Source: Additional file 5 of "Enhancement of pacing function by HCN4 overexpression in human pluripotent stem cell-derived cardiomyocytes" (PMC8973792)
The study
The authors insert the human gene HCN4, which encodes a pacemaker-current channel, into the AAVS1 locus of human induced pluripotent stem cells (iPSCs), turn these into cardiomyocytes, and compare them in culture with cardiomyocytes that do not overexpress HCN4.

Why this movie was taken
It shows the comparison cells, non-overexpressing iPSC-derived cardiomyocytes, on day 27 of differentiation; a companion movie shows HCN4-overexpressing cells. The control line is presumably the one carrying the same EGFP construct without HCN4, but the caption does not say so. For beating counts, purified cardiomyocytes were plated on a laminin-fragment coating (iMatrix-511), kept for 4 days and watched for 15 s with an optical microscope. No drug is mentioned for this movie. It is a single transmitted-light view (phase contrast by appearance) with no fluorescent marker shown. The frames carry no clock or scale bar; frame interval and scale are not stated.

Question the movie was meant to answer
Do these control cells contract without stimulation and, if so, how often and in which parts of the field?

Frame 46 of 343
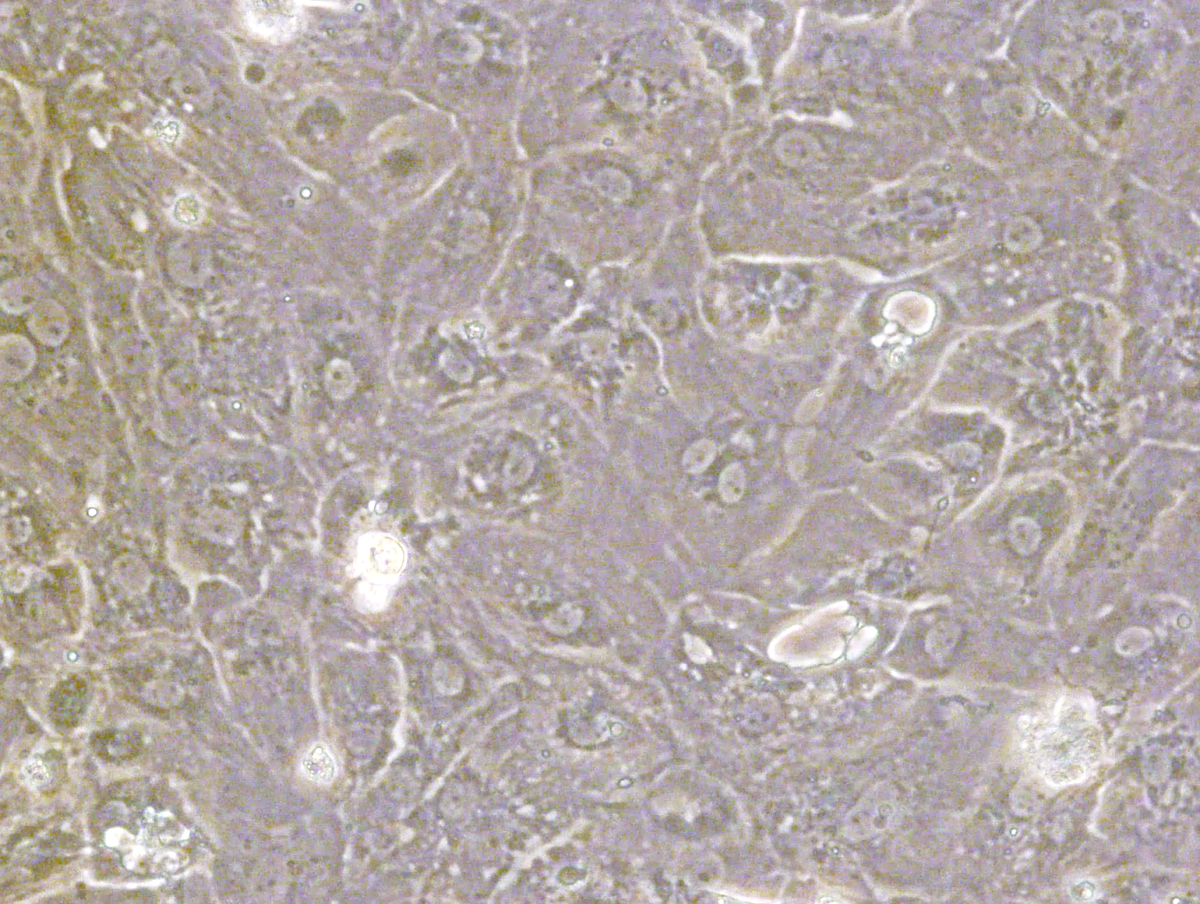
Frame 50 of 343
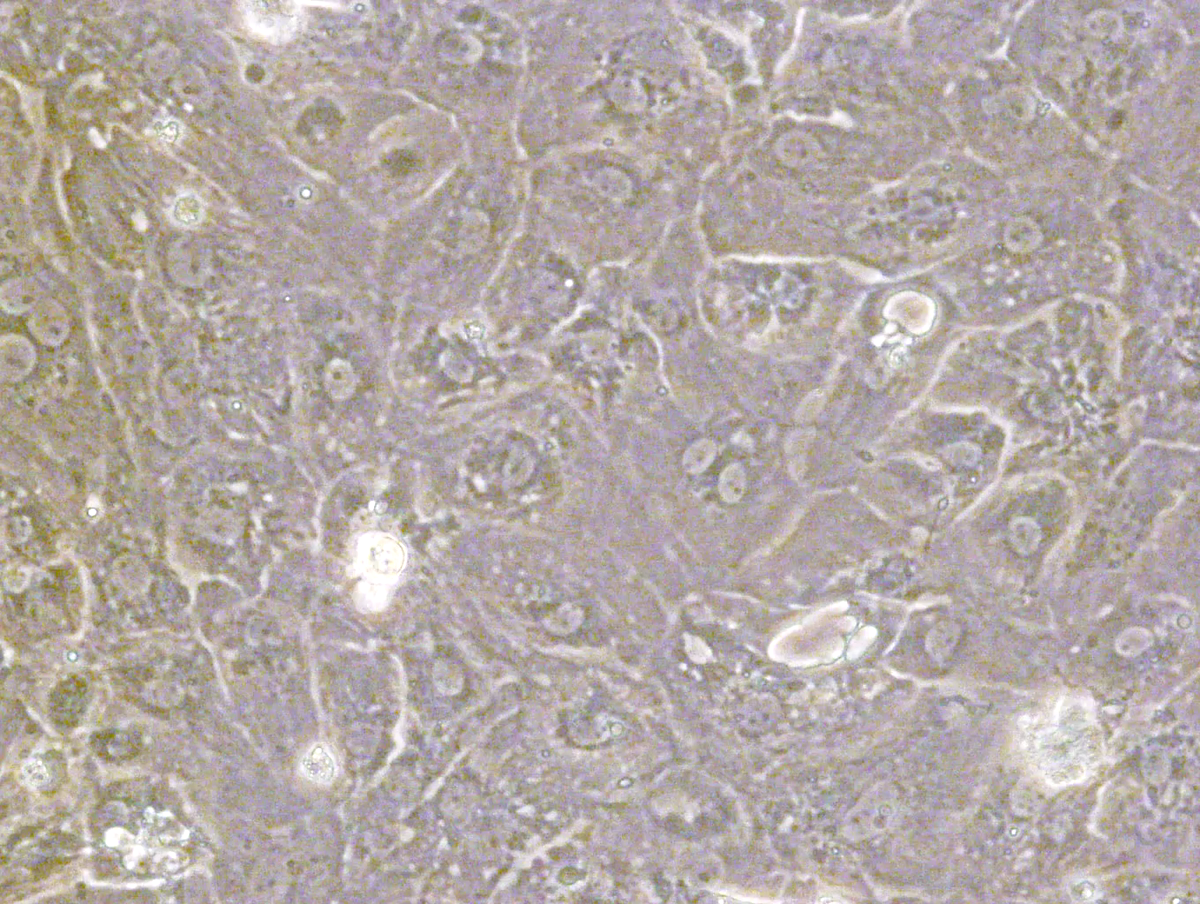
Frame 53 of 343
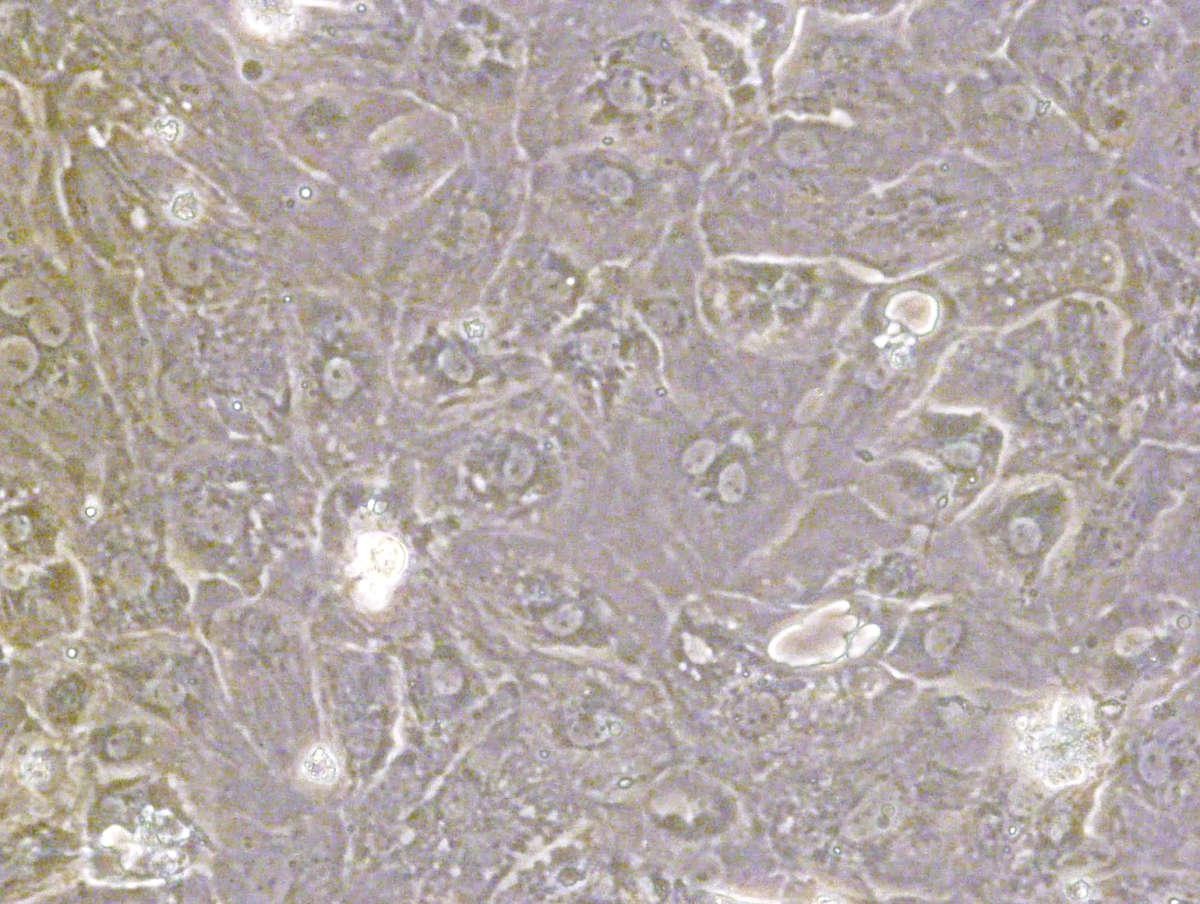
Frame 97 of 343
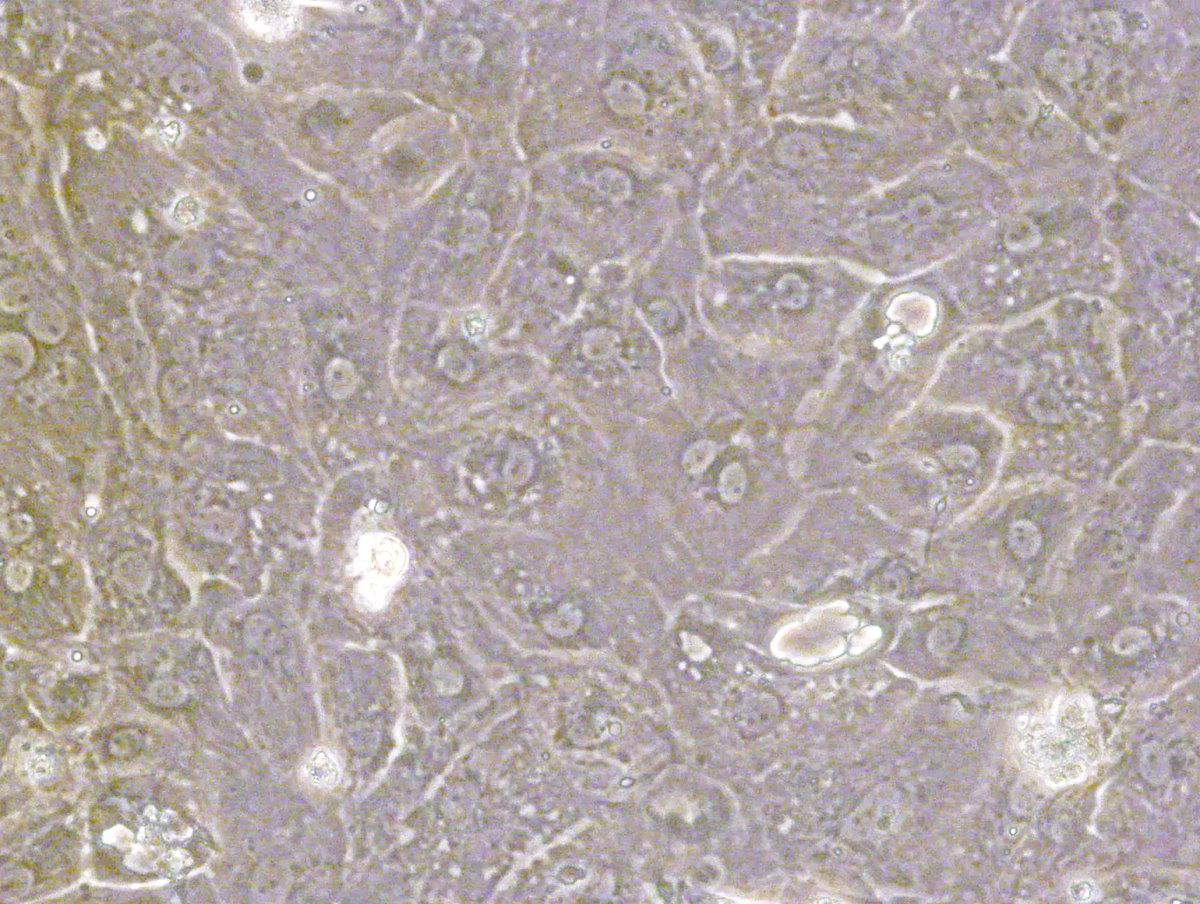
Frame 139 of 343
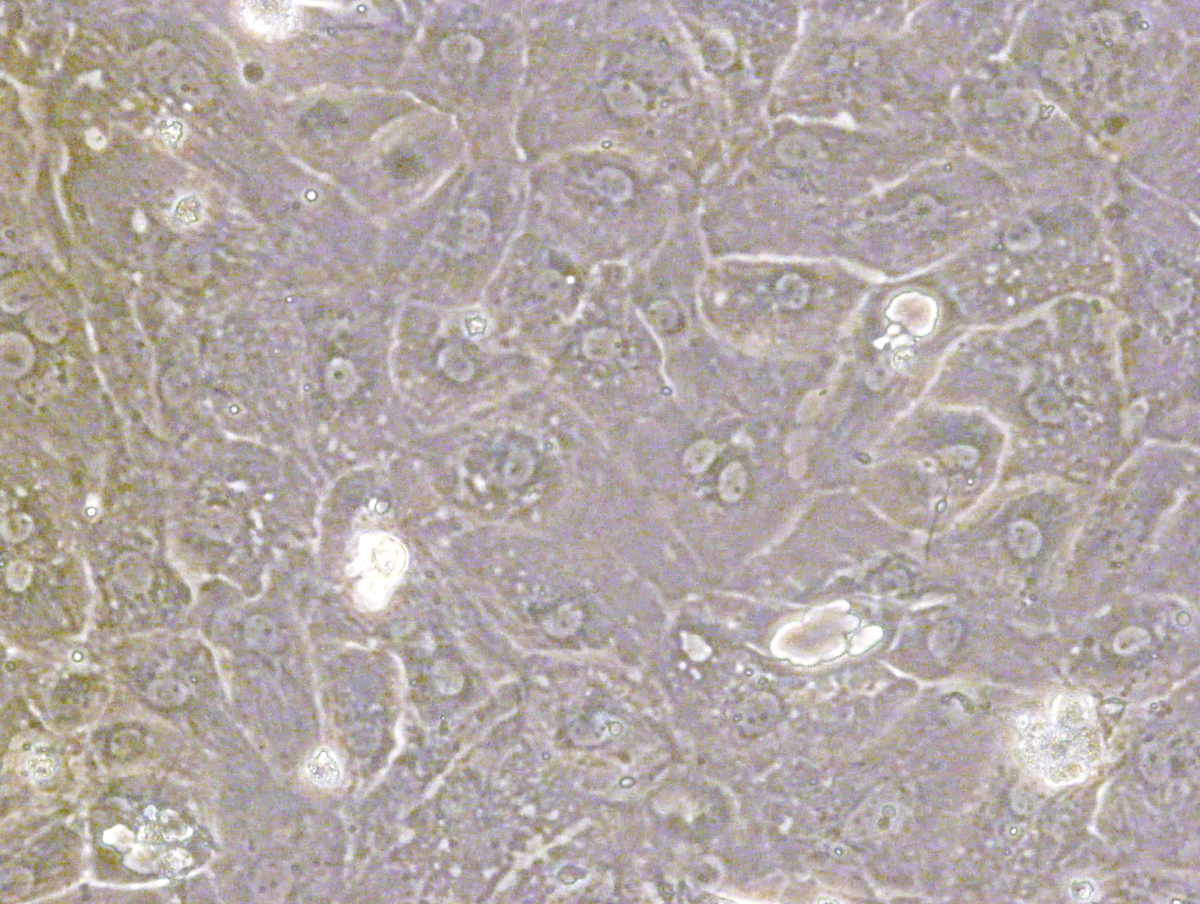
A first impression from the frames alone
Early cells gather and lose relief briefly while neighbours hold contraction for about a second longer, in every beat that can be followed. Seen: early cells show strong relief at frames 46, 142 and 335, with much of it lost one refreshed view later (53, 149, 343). The star-shaped and top-centre cells hold theirs to about frame 69, 167 and 266. The difference therefore lies in duration as well as order. Established: in a dyssynchronous heart, early-activated wall shortens first and is then stretched by late-activated wall. Inference: the sheet may do the same in miniature, with late cells pulling early ones flat while those are still active. Alternatively, early cells may have short calcium transients, or their relief may be brief buckling rather than a full twitch. If stretch is the cause, visible relief would underestimate how long early cells stay active.

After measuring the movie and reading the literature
Early-beating heart cells relax while neighbours hold
In one sheet of stem-cell-derived heart cells, the patches that shorten first in each beat give up much of that shortening while other patches stay contracted, but the movie cannot tell whether they are pulled out by their neighbours or simply have shorter twitches.

The cause proposed for this finding, late cells pulling early ones flat, cannot be established from the movie: there is no calcium, voltage or force signal, and most mechanical signatures that could be checked were absent or undecided.

The behaviour itself is real in part. Control heart-muscle cells made from human stem cells beat four times. Pictures refresh only every six or seven frames, but early and late cells appear in the same pictures, so freezing cannot create the difference. The lower-right corner cell gains strong relief at frames 142 and 335 and has none one view later, while top-centre cells are then at or near their peak and hold. Of three early cells named, one loses nearly all relief, one most, one gradually. Left-edge and lower-left sites, named as holding, decline in mid-beat. Area tracking agrees: the corner cell shrinks by about 9% and then sits near its resting area. Tiles chosen on one beat behave alike in others, and the same split appears in four beats of the HCN4-overexpressing movie at the same scale. It was not clear in the coarser co-culture view. Duration in seconds is unknown.

If neighbours stretch early cells, these should pass their resting size, later cells should be stretched first, and early cells should shorten again if released while active. Only 1 of 15 early regions clearly passes rest; 6 stay short. The corner cell's apparent overshoot depends on the measuring box. Five of 15 regions shorten again with a consistent sign, but only 2 of 15 beyond noise in every testable beat. Late tiles were pre-stretched in 0 of 6 held-out first views here and 7 of 12 in the HCN4 movie. Early areas near late ones recovered less than distant ones, the opposite of the simple prediction, although smoothing biases that test. Short intrinsic twitches in a mixed cell population are nearly as likely; the paper's own staining shows one ventricular marker in only some cells.

The source paper cites this movie with its beating rate; none of its six figures plots contraction pattern. The nearest known work, opened here, reports that such sheets on glass or plastic contract in several phases with locally varying onset and duration, and models cells being stretched by neighbours (PMC9299844). What remains new is modest: in two movies, patches that shorten first tend to be brief. The practical caution that relief may understate activity is reasonable but untested.

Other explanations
1. Intrinsically shorter twitch or calcium transient in early cells, about 0.4. For: 14 of 15 regions only return toward rest or stay short; Fig 4C shows MLC2v in only some cells of both lines, so the sheet is mixed. Against: mid-beat re-shortening in 5 of 15 and the single overshoot. Both causes may act together. Untested: no calcium or voltage movie.
2. Brief buckling or focus change read as shortening, about 0.1. For: phase contrast depends on height, and crumpled texture changes strongly. Against: corner shortening persists with boxes 10 px larger and smaller and two flow methods, -3 to -11%.
3. Sampling, freeze or compression artefact, under 0.05. Early and late cells share the same refreshed pictures; quiet patch and rest frames are flat; held-out beats agree. But how sharply relief seems to be lost depends on the phase of the refresh.
4. Random order between beats: rejected within these four beats, r = 0.62-0.86.

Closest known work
PMC9299844 (opened) is nearest: hiPSC-cardiomyocyte monolayers on glass or plastic show multiphasic, beat-constant contraction; adjacent squares differ in start time and duration; single cells, detached sheets and hydrogel cultures show mostly single twitches. Their model has cells shorten, then be spontaneously stretched as force in adjacent cells grows. Same: cell type, likely a rigid dish, heterogeneous timing and duration, proposed mechanism. Differs: motion on 100-um squares rather than signed strain of patches; calcium amplitude rather than activation order varied. Left as new: only the descriptive link that early patches tend to be brief.
PMC13574337 (opened): sarcomere tug-of-war inside single hiPSC-cardiomyocytes with overextension; sub-cellular and stochastic.
PMC10716988 (abstract only): early shortening then systolic rebound stretch of early-activated ventricular wall; organ scale.

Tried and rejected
Spearman -0.43 between onset fraction and late hold over 294 tiles shares a normalisation, so held-out beats replaced it. Pre-stretch in 35% of 20 late tiles was measured on the frames that chose them and failed on held-out beats, 0 of 6. Overshoot as general evidence for stretch: rejected, 1 of 15 regions. Proximity to late areas: opposite to prediction, though the test is biased. Immediate neighbour release: not found. Frame rate not recoverable. First load of companion movies failed for memory, rerun.

